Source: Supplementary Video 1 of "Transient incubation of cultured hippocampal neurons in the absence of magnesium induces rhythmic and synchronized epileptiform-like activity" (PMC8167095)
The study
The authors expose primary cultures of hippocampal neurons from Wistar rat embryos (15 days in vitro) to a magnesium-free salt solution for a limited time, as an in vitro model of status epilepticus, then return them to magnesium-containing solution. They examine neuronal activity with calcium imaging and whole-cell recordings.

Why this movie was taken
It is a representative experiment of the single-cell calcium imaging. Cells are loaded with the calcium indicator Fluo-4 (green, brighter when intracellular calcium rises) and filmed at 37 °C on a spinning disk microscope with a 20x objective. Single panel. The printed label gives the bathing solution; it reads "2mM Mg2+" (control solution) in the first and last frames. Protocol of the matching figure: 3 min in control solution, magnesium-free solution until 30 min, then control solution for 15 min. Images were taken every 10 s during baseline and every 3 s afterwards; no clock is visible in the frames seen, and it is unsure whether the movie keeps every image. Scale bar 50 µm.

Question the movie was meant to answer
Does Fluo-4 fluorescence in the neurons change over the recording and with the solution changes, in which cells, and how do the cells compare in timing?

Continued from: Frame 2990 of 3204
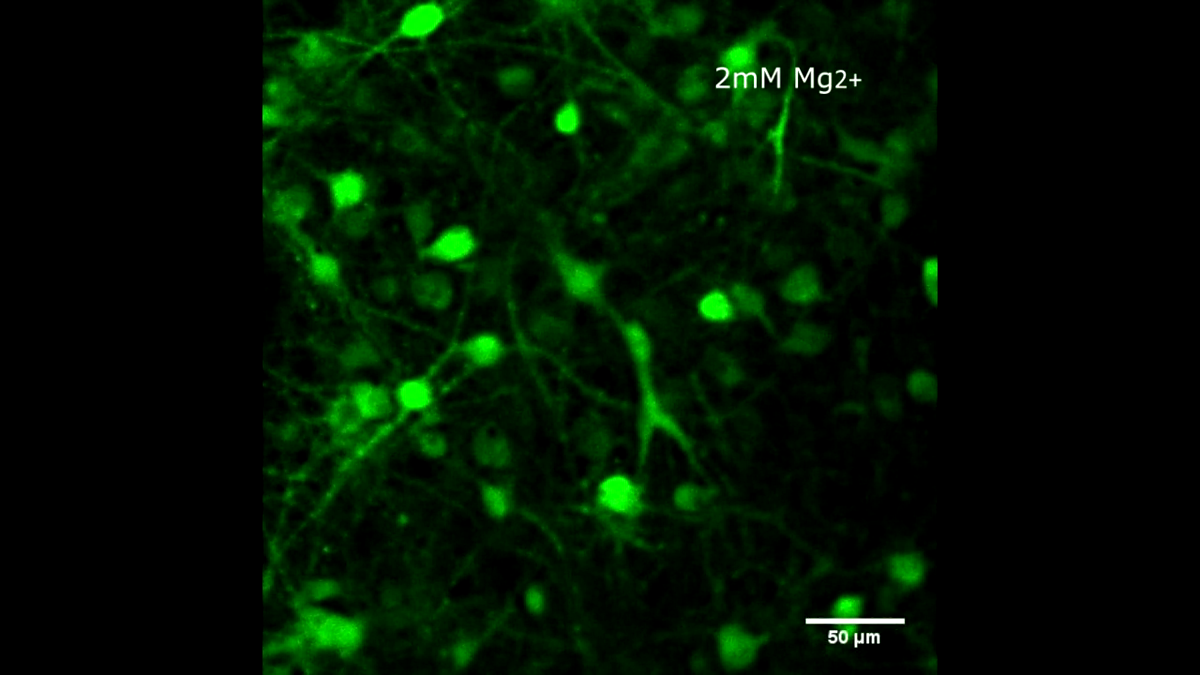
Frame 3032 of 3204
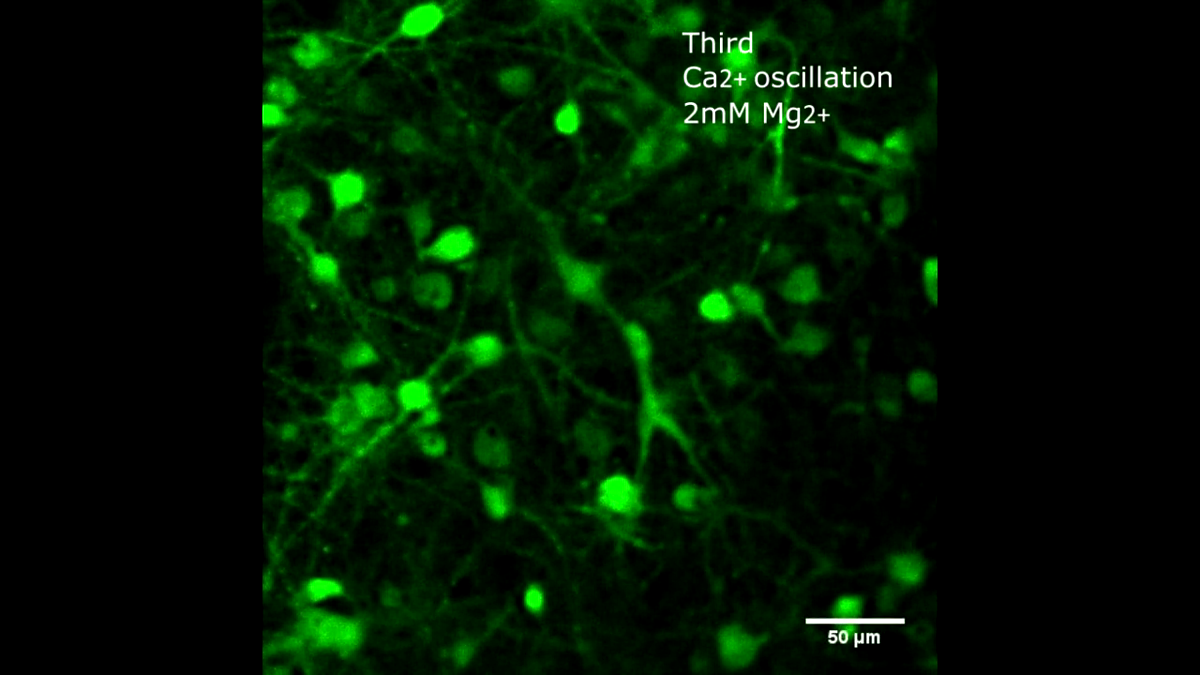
The network fires a third labelled calcium oscillation in 2 mM Mg²⁺, so restored Mg²⁺ has not stopped shared volleys. Neurons rest at first, then the small round cells near the teardrop cell, the cell above the clump and the wedged bodies rise together within about 6 s. The clump and its neurites peak a few seconds later. This onset comes a little over 2 min after the second, a longer wait than the previous one, perhaps because vesicle refilling or K⁺ current decay has slowed, though two gaps cannot show a trend.

Recovery differs between cells: the round cells near the teardrop cell are almost back to rest about 25 s after onset, while the cell above the clump and a lower-left neighbour remain partly raised, suggesting longer firing or slower clearance. The pale neighbour joins again, nearly doubling its signal.

Branches beneath the persistently bright cell rise in step with the first cell bodies, whereas the arbor to its right and a branch above the stellate cell follow about 4 s later. The later signals fit glial store release, though dendritic entry remains possible for all of them.

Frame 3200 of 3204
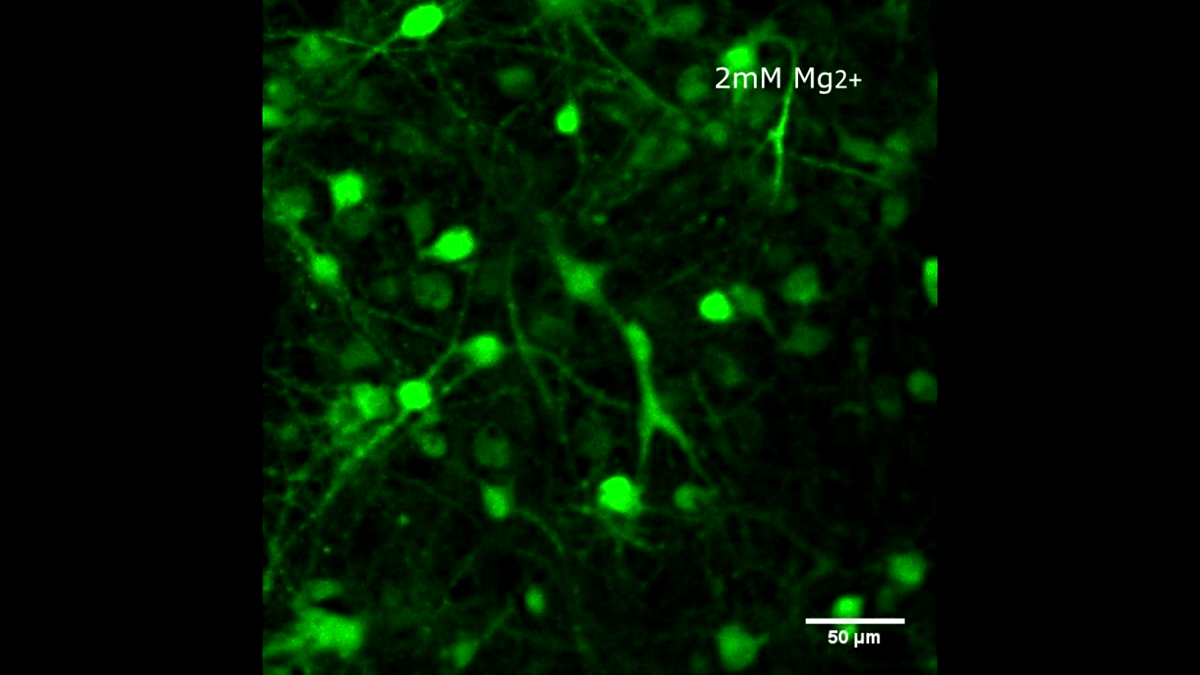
The network clears its third volley in 2 mM Mg²⁺ and rests to the end of the recording, again returning to low calcium by its own extrusion. The cell above the clump, the lower-left neighbour and the upper-right cells lose most of their signal within about 25 s, so their partial recovery was a slower tail, not failed clearance. Cell bodies then stay low for nearly 2 min with no fourth volley, and the images are close enough together that one of the usual length would show. About 2.5 min or more since the last onset exceeds both earlier gaps, which hints at slowing, perhaps through slower vesicle refilling or stronger K⁺ currents, but proves no trend.

The thin upper-right process goes on brightening while cell bodies are quiet, and the straight one beside it remains visible, fitting long-lasting glial calcium or dendritic entry. The persistently bright cell, the bright round cell right of the forked neuron and the teardrop cell stay at the display limit, and the stellate cell remains far above its control signal. Most small round neurons, by contrast, end close to where they began. Mg²⁺ therefore did not abolish volleys, but the network ends quiet rather than overloaded in most cells.

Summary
Recurrent glutamate synapses couple these neurons, and Mg²⁺ block of NMDA receptors normally limits how far excitation spreads. In control solution calcium stayed fairly steady. Around Mg²⁺ removal a brief shared burst came first (frames 43–55), then a large discharge that reached most of the field (frame 103) and faded slowly. After weaker events the network fired again (frame 428) and settled into shared volleys about 1.4–2.1 min apart, each fading within about 20–30 s. Between volleys most responders stayed on a plateau well above control. Vesicle depletion and K⁺ currents probably ended each volley.

After a last short volley at frame 1915 and a near-blackout, volleys stopped for about 9 min and small round cells fell back close to control, still under the Mg²⁺-free label. A volley began within about 10 s of the label's return to 2 mM Mg²⁺ (frame 2578), and three labelled oscillations followed (near frames 2720, 2835, 2998), 1.5–2.2 min apart, before a quiet ending. AMPA receptors and depolarization-relieved NMDA receptors could sustain this; in similar cortical cultures in low Mg²⁺, blocking either AMPA or NMDA receptors reduces or stops the oscillations (PMC3885603). Times assume about 0.8 s per frame, and the label changes do not match the protocol at one uniform rate.

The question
Largely answered for this field. Fluo-4 rises after Mg²⁺ removal, mainly in small round neurons and the clump, then falls and rises in shared volleys (frames 428, 487, 541, 640, 757, 889, 1003, 1111, 1267, 1405, 1561, 1693, 1837, 1915). Responders start within about 5 s of each other, the lower clump up to about 4 s after the round cells, and recovery varies. The pale neighbour rises only slightly in Mg²⁺-free volleys but nearly doubles in those after Mg²⁺ return; the forked neuron mostly stays out. Mg²⁺ return did not abolish synchrony. The preceding silence cannot be credited to the labelled Mg²⁺ return, unless Mg²⁺ came back earlier than the label says. Saturation and field-wide brightness steps limit amplitudes, and one field shows no reproducibility.

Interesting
Fine branches often light up 3–14 s after cell bodies in Mg²⁺-free solution, and sometimes alone, including while neurons are silent. In 2 mM Mg²⁺ those beneath the persistently bright cell rise almost with the cell bodies, while others still lag by about 5 s. This could be astrocyte store release; in other preparations long seizure-like discharges, but not brief ones, recruit astrocytes late (PMC2854117). I am fairly certain of the timing, not of the cell type. Label astrocytes with SR101 or GFAP, and block stores or metabotropic glutamate receptors.

Some cells end in a lasting bright state. The persistently bright cell climbed gradually to saturation by about frame 520, the bright round cell right of the forked neuron rose across the blackout (frames 1915–1939), and neither reversed with Mg²⁺. An oval cell below them saturated for minutes and then recovered, so such states need not be permanent. This could be sustained entry or failing clearance. I am moderately sure of the change, unsure of its cause. Use a ratiometric indicator with a death marker, and add an NMDA receptor blocker.

The raised plateau and the volleys vanish together after the blackout. In related cultures a calcium plateau outlasts 3 h of low Mg²⁺ (PMC6005175); here small round cells recover. I am fairly sure of the fall, unsure whether the network exhausted itself or was disturbed. Log every solution change and repeat without touching the dish.

